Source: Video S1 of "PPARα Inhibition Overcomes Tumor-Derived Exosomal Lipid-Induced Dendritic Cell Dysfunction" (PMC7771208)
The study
The authors collect exosomes released by mouse tumor cells (TC-1 or MC38 unless specified), give them to mouse dendritic cells, mainly cultured from bone marrow, and test effects on the cells' lipid content, metabolism and ability to prime T cells.

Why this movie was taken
To follow intracellular lipid in living dendritic cells given tumor exosomes. If this is Video S1, the signal is Bodipy 493/503, a neutral lipid dye, displayed in red. Single panel, one colour, imaged on an Opera Phenix High Content Screening System every 30 min. About 40 frames; no clock or scale bar is visible in the two frames checked. Exosome dose, the time of addition relative to the first frame, and total duration are not stated for the movie.

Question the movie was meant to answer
Does the neutral lipid signal in dendritic cells change over time with tumor exosomes, and if so, when and where in the cells?

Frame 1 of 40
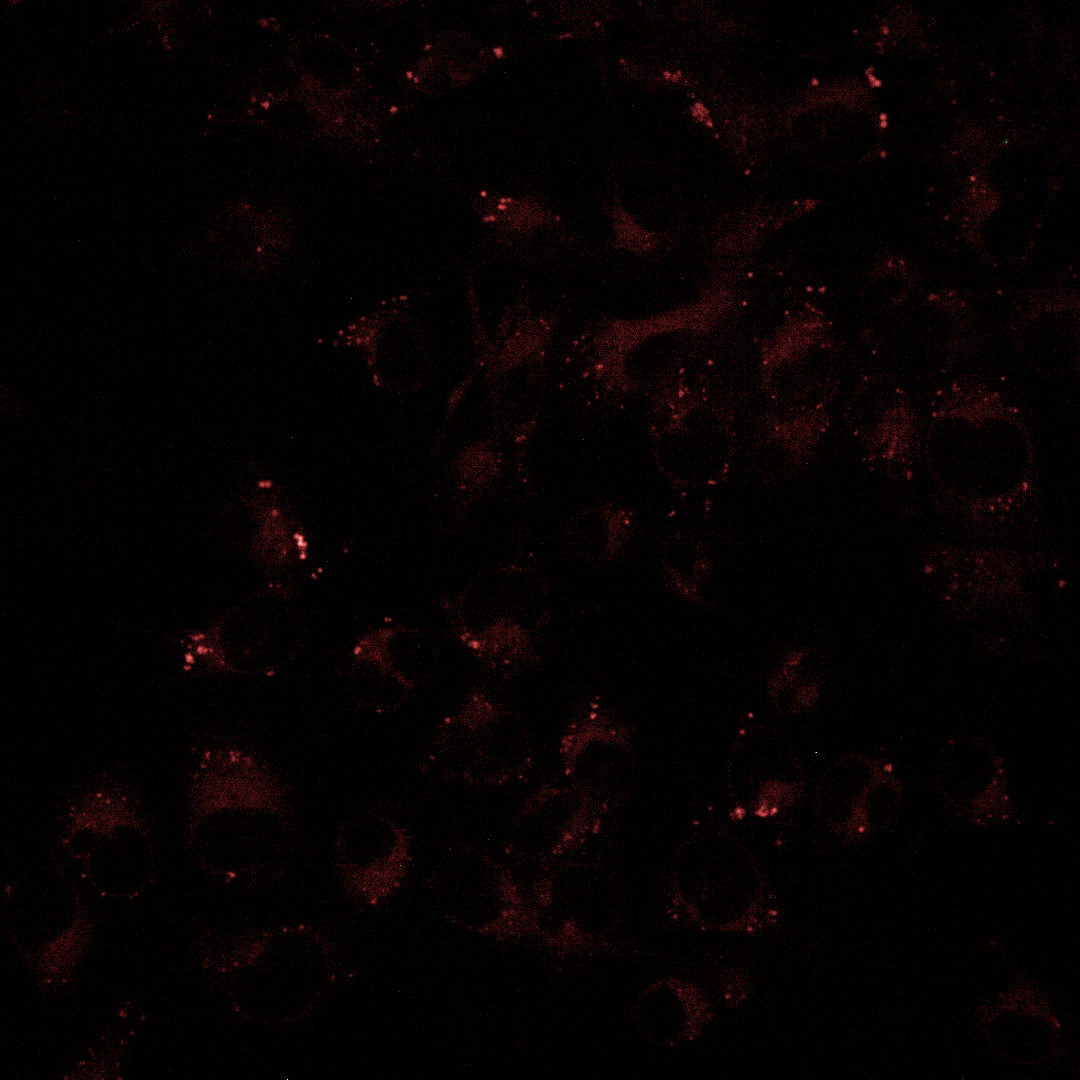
These are probably living mouse dendritic cells grown from bone marrow, carrying a modest store of neutral lipid. Dendritic cells sample their surroundings, process antigen and present it to T cells. Like most cells, they park surplus fatty acids as triglyceride and sterol esters in lipid droplets, which bud from the ER and are later consumed by lipolysis or lipophagy. In other tumor studies, dendritic cells that accumulate lipid bodies with oxidized lipid cross-present antigen poorly [PMC5730553]. The experiment asks whether tumor exosomes, which cells can take up and which carry fatty acids, push this balance toward storage.

The dye, probably Bodipy, partitions most strongly into droplets and weakly into membranes. That fits what the cells show: a dim haze gathered to one side of a large dark oval, probably ER-rich cytoplasm beside the nucleus, and small bright puncta around it and toward the cell edge, probably droplets. Most cells hold only fine, scattered puncta, while a few carry tight, brighter clusters, so lipid load already differs between neighbours. Most cells are rounded, with some elongated ones among them.

The companion movie shows similar cells with a separate exosome dye on top of the same kind of haze and puncta, so this single-signal movie is very probably the lipid record and not the PKH67 one. Exosome spots are scarce when that movie begins, so exosomes were probably given shortly before imaging here too, but this frame remains a starting reference and not a proven untreated baseline.

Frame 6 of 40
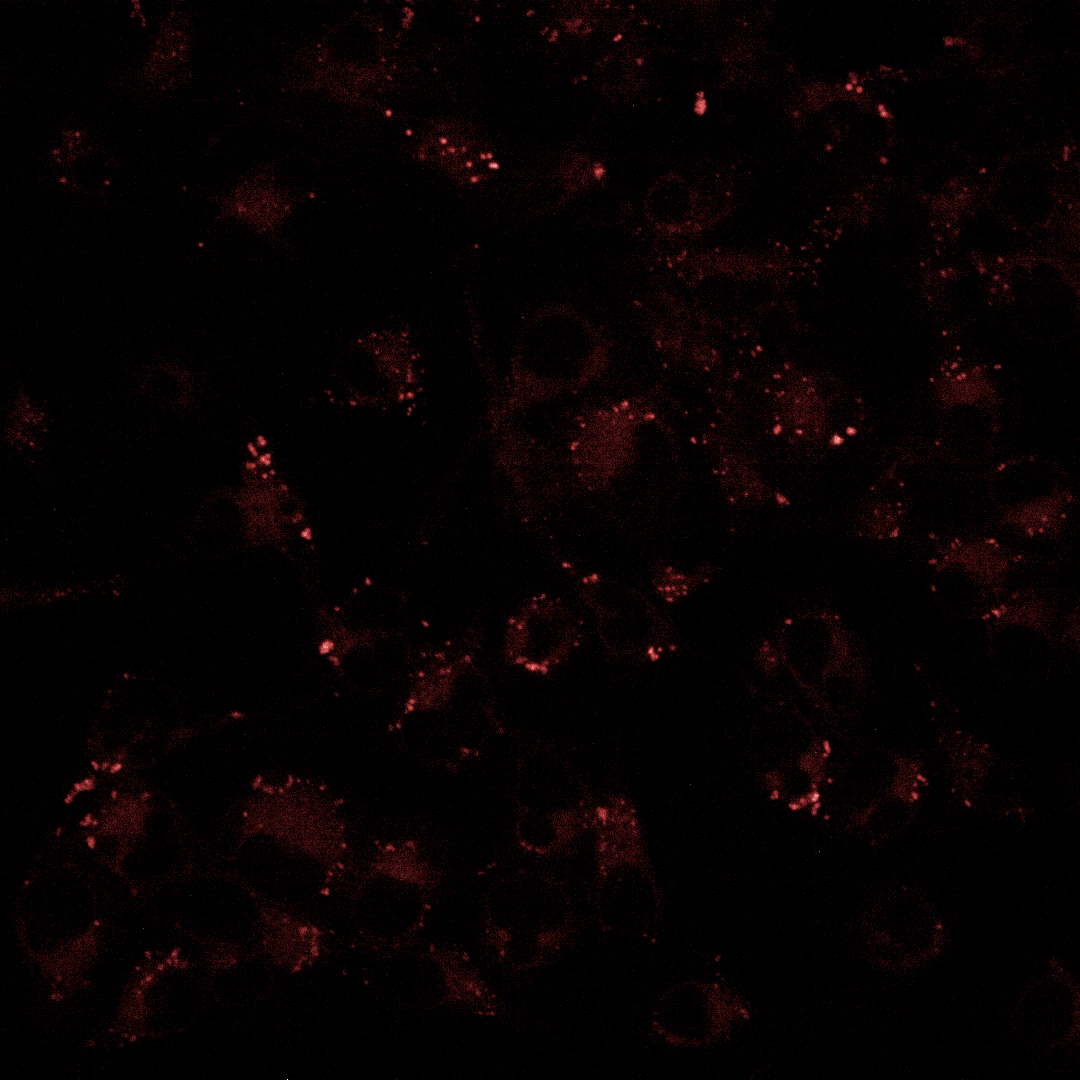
The dendritic cells are gathering more lipid into discrete stores. Over about 2.5 hours, puncta become larger, brighter and about a quarter more numerous, with nearly all of the change in the fifth and sixth frames, and the total signal in puncta rises by roughly 70%. The cytoplasmic haze hardly changes. A broad-bodied cell that stays recognisable near the lower edge of the group gains coarser puncta around its haze, and a central cell now carries an arc of them around its dark interior. Load remains uneven between neighbours.

The droplets are probably filling: ER enzymes esterify fatty acids into triglyceride, which can enlarge droplets within hours. Existing droplets may also be clustering or fusing. A rise in puncta without a matching rise in haze argues against a simple increase in overall staining, though slow dye entry into droplets could still contribute. Lipid held in endolysosomes could look similar. Slightly more of the field is covered by cells by frame 6, so part of the total gain is not a gain per cell.

The cells crawl and change shape throughout, so they are alive and active. Without untreated cells, the rise cannot yet be assigned to exosomes.

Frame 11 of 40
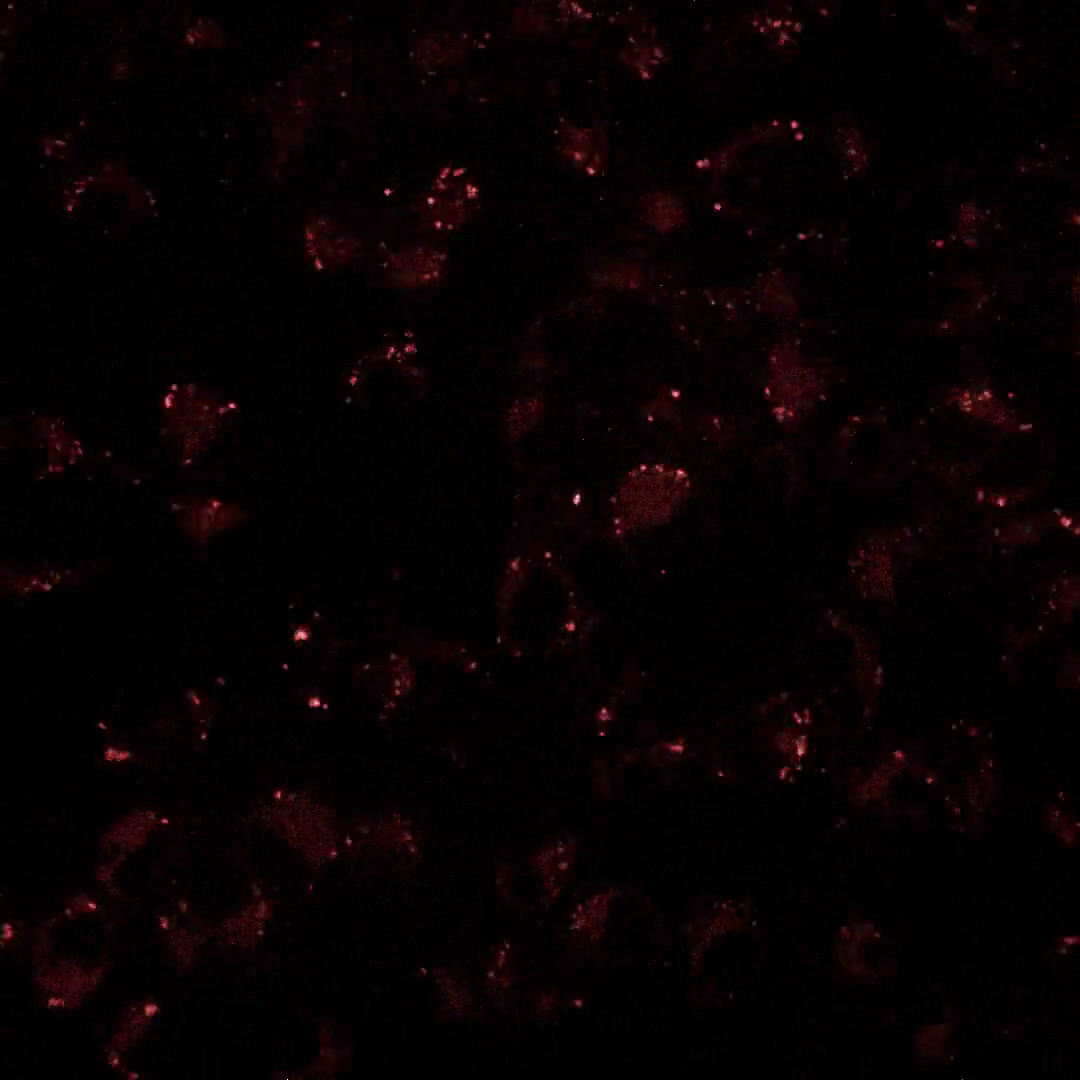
The dendritic cells hold on to their larger lipid stores, but the early gain stops. Over these 2.5 hours the number of coarse puncta stays about the same, while fine puncta fall by more than half between frames 6 and 9 and do not come back by frame 11. The faint rims around dark nuclei fade with them. The background grain of the images disappears over the same frames, so heavier image compression, perhaps with some defocus, explains the missing fine droplets better than lipolysis does. The haze in the cells keeps its brightness, which argues against bleaching. In the upper part of the group, puncta also dip at frame 10 and return at frame 11, too fast and too local for a real loss of lipid.

Stores are being rearranged more than enlarged. The strongly hazy central cell keeps its haze and carries puncta mainly along its margin, while the neighbouring ring-shaped cell, if it is the same one, goes from a tight, crowded ring to a wider one with a few bright spots. Droplets are probably carried along microtubules and pushed aside as cells crawl; fusion or lipolysis could also thin them, but neither is resolved at 30-minute spacing.

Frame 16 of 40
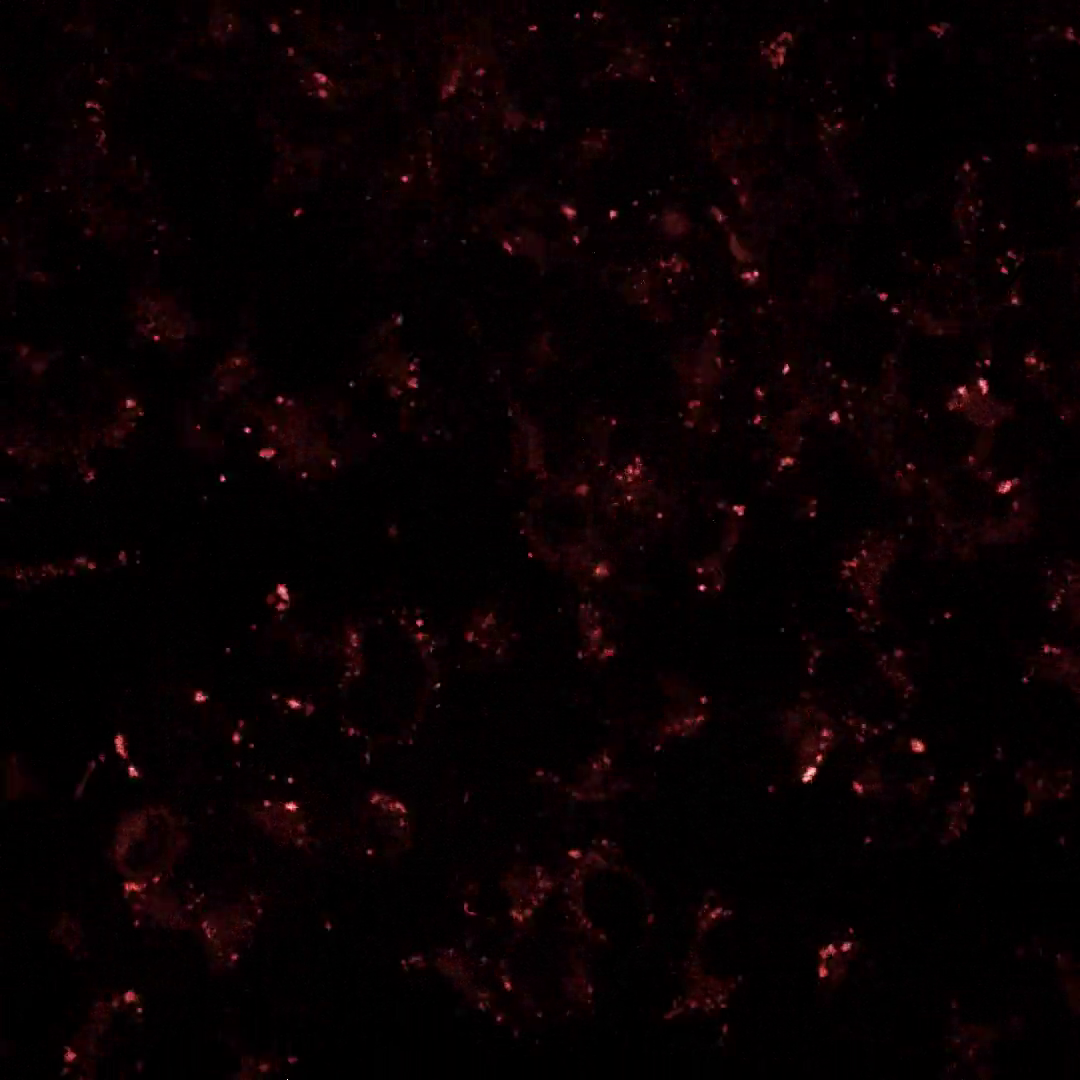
The dendritic cells resume gathering lipid into discrete stores while they cover more ground. From about frame 14, puncta are more numerous and widely scattered, and by frame 16 there are about 40% more of them than at frame 11, with roughly half as much signal again. Cells meanwhile extend over about a third of the field instead of a quarter, mostly in the upper part, and the haze within them thins by about a tenth. The hazy central cell shows the change in arrangement best: it stays compact with puncta along its margin until frame 13, then dims as a cluster of puncta appears over its body and loosens by frame 16. The pause noted at frame 11 therefore looks temporary.

Continued esterification of fatty acids into droplets could produce the rise, with dye probably partitioning from ER membranes into the growing lipid cores. Cell spreading explains the thinner haze at least as well, because flattened cytoplasm is shallower and sets droplets apart. In the lower part of the group, one cell now outlines a broad dark interior with fine puncta. The signal in puncta rises only slightly more than the area the cells cover, so a gain per cell is modest and still unproven.

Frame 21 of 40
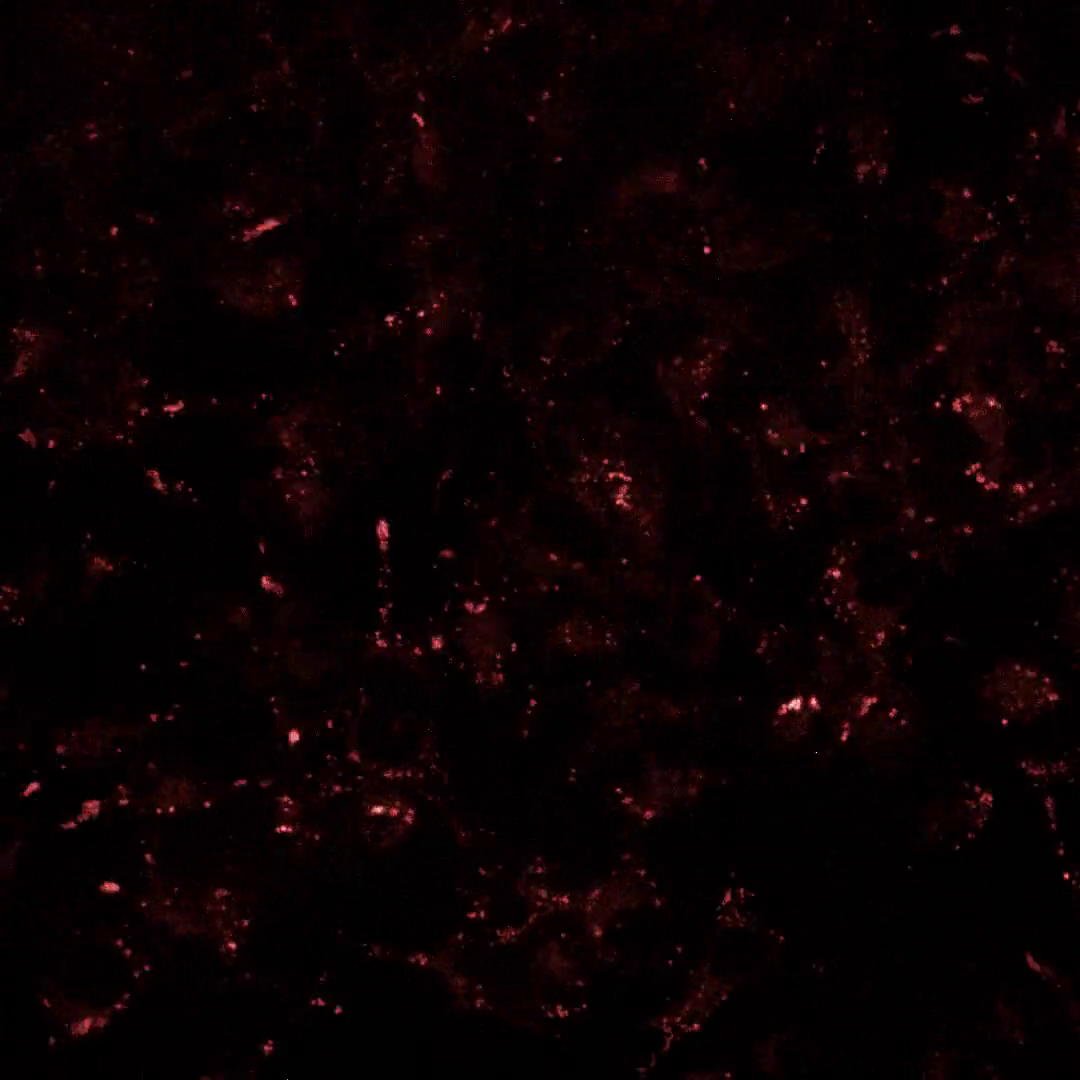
The dendritic cells go on adding separate lipid stores until about frame 20, and then part of the group drops out of view. Between frames 16 and 20 puncta increase by roughly a third in number and total signal, about in step with the spread of cells over more of the field, so the gain per cell is uncertain. At frame 21 the puncta in the upper part dim to about half their frame 19 signal, where cells also look blurred, while stores elsewhere stay bright; focus explains that loss best. In the central region, one cluster spreads into well-separated, coarse puncta by frames 18 to 19 and sits more tightly over a hazy cell body by frames 20 to 21. Haze coexists with puncta there, so storage in droplets has not emptied the diffuse pool.

Puncta that persist as separate spots while changing spacing suggest droplet transport, probably by microtubule motors, plus cell reshaping, more than wholesale fusion or lipolysis. At frame 20 a straight file of puncta with a bright end appears left of centre and persists, probably marking a thin cell process carrying lipid. A cell near the right edge keeps its bright cap of puncta throughout, so some stores last for hours.

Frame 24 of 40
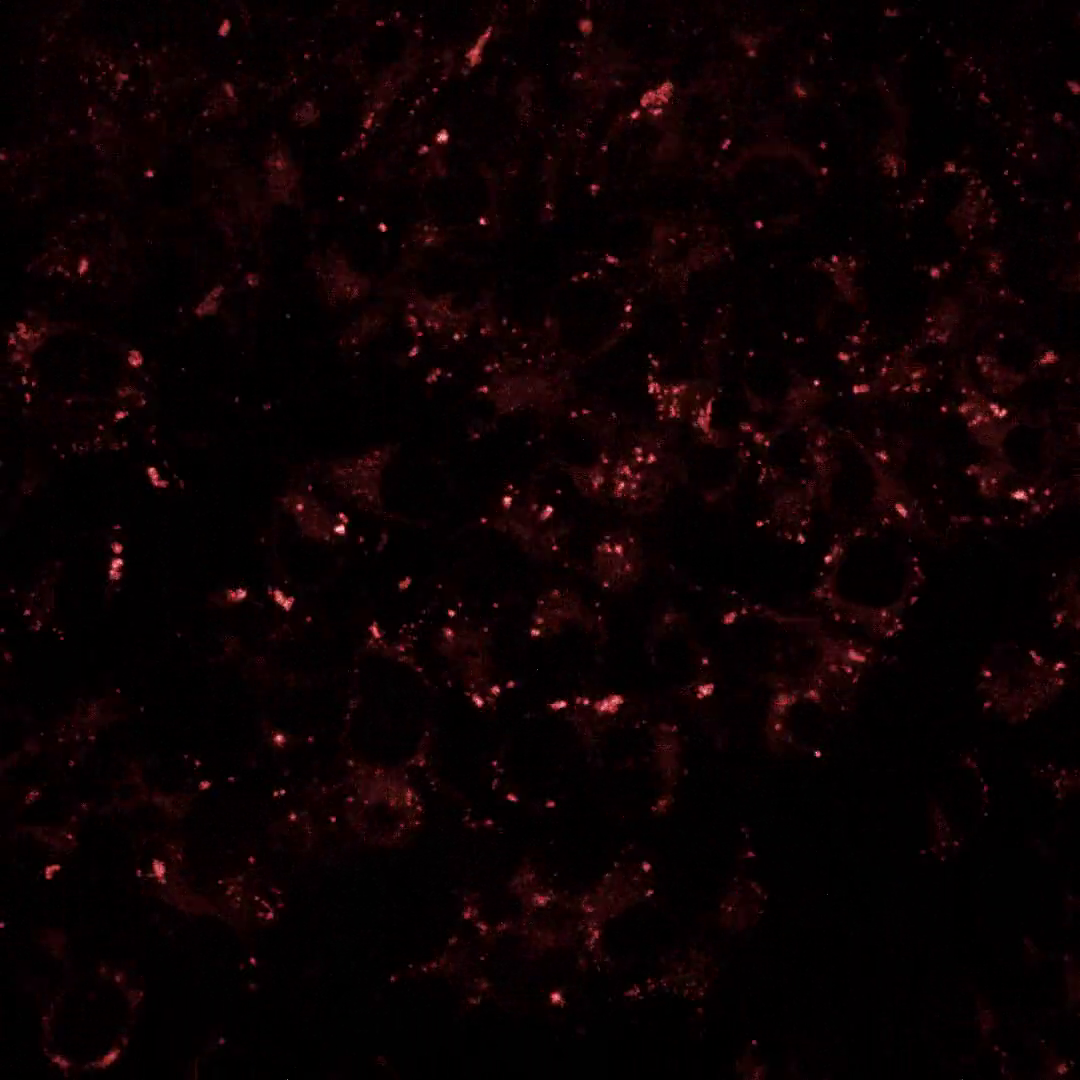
The dendritic cells now show more stored lipid than at any earlier point, and more of it sits in coarse clumps. Puncta return across the upper part of the group by frames 22 to 23, together with sharper cell outlines. Recovered focus explains this return better than a burst of lipid synthesis, and it supports reading the earlier dimming as focal. Beyond that recovery, the signal in puncta at frame 24 is about a quarter above that of frames 18 to 20, and coarse puncta are about a quarter more numerous, although cells still spread over somewhat more of the field. Droplets are therefore probably still filling or docking together.

Stores rearrange within cells. The central cell's tight cluster spreads by frame 22 and lies over a hazy body again by frame 24, while a neighbour's compact cluster broadens into two clumps. Several cells now show large dark ovals rimmed by haze and puncta, notably right of centre and in the lower left corner. These are probably nuclei, with droplets confined to the surrounding cytoplasm, though large vacuoles could look alike.

The straight file of puncta is gone by frame 23; if it lay in a cell process, the process probably retracted or moved, or its droplets left it.

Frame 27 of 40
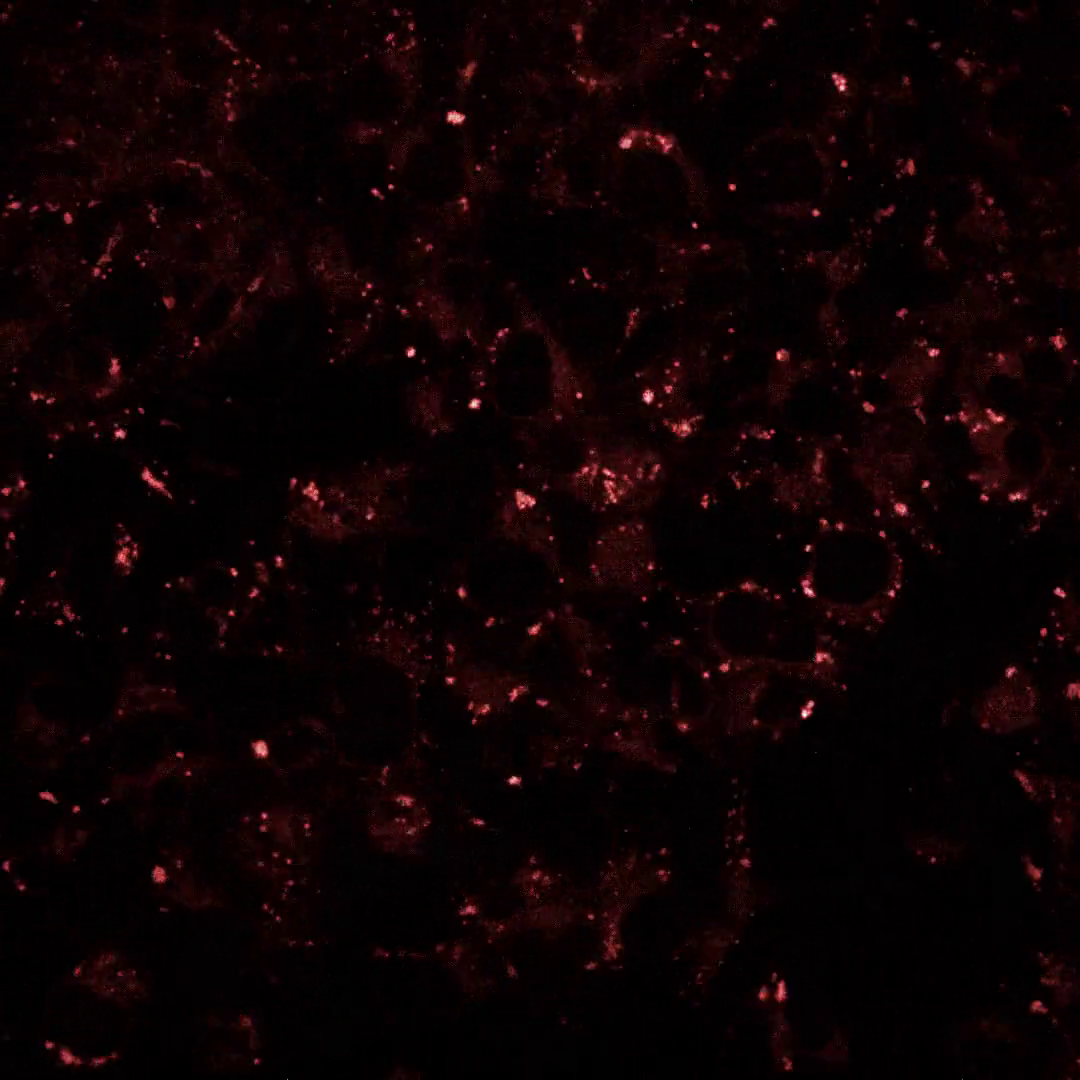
The dendritic cells keep their lipid in many separate stores and move them around within 30 to 60 minutes. The signal in puncta grows by about 15%, matched by cells spreading over more of the field, so the average load of the occupied area barely changes; the largest clumps nevertheless become more common. Right of centre, one cell holds spaced puncta around its large dark oval throughout, and its rim brightens by frame 27, while a neighbouring oval gains a similar beaded rim. This fits droplets confined to a thin shell of cytoplasm around a nucleus, although a large vacuole is still possible.

Neighbours diverge. The central cell keeps its puncta but rearranges them from a cluster into an arc and then short rows, probably by droplet transport and cell reshaping. The cell just below it loses its coarse puncta by frame 26 and keeps a broad haze with fine spots. Lipolysis could do this, but droplets leaving the focal plane would look the same.

Left of centre, the straight file seen around frames 20 to 22 reappears in the same place at frame 26 and is gone again by frame 27. A lasting thin process that droplets enter and leave, or that drifts through focus, fits this better than one retraction. Beside the sparse area at lower right, another file of puncta lengthens by frames 25 to 26 and persists, probably lipid along a cell edge or process.

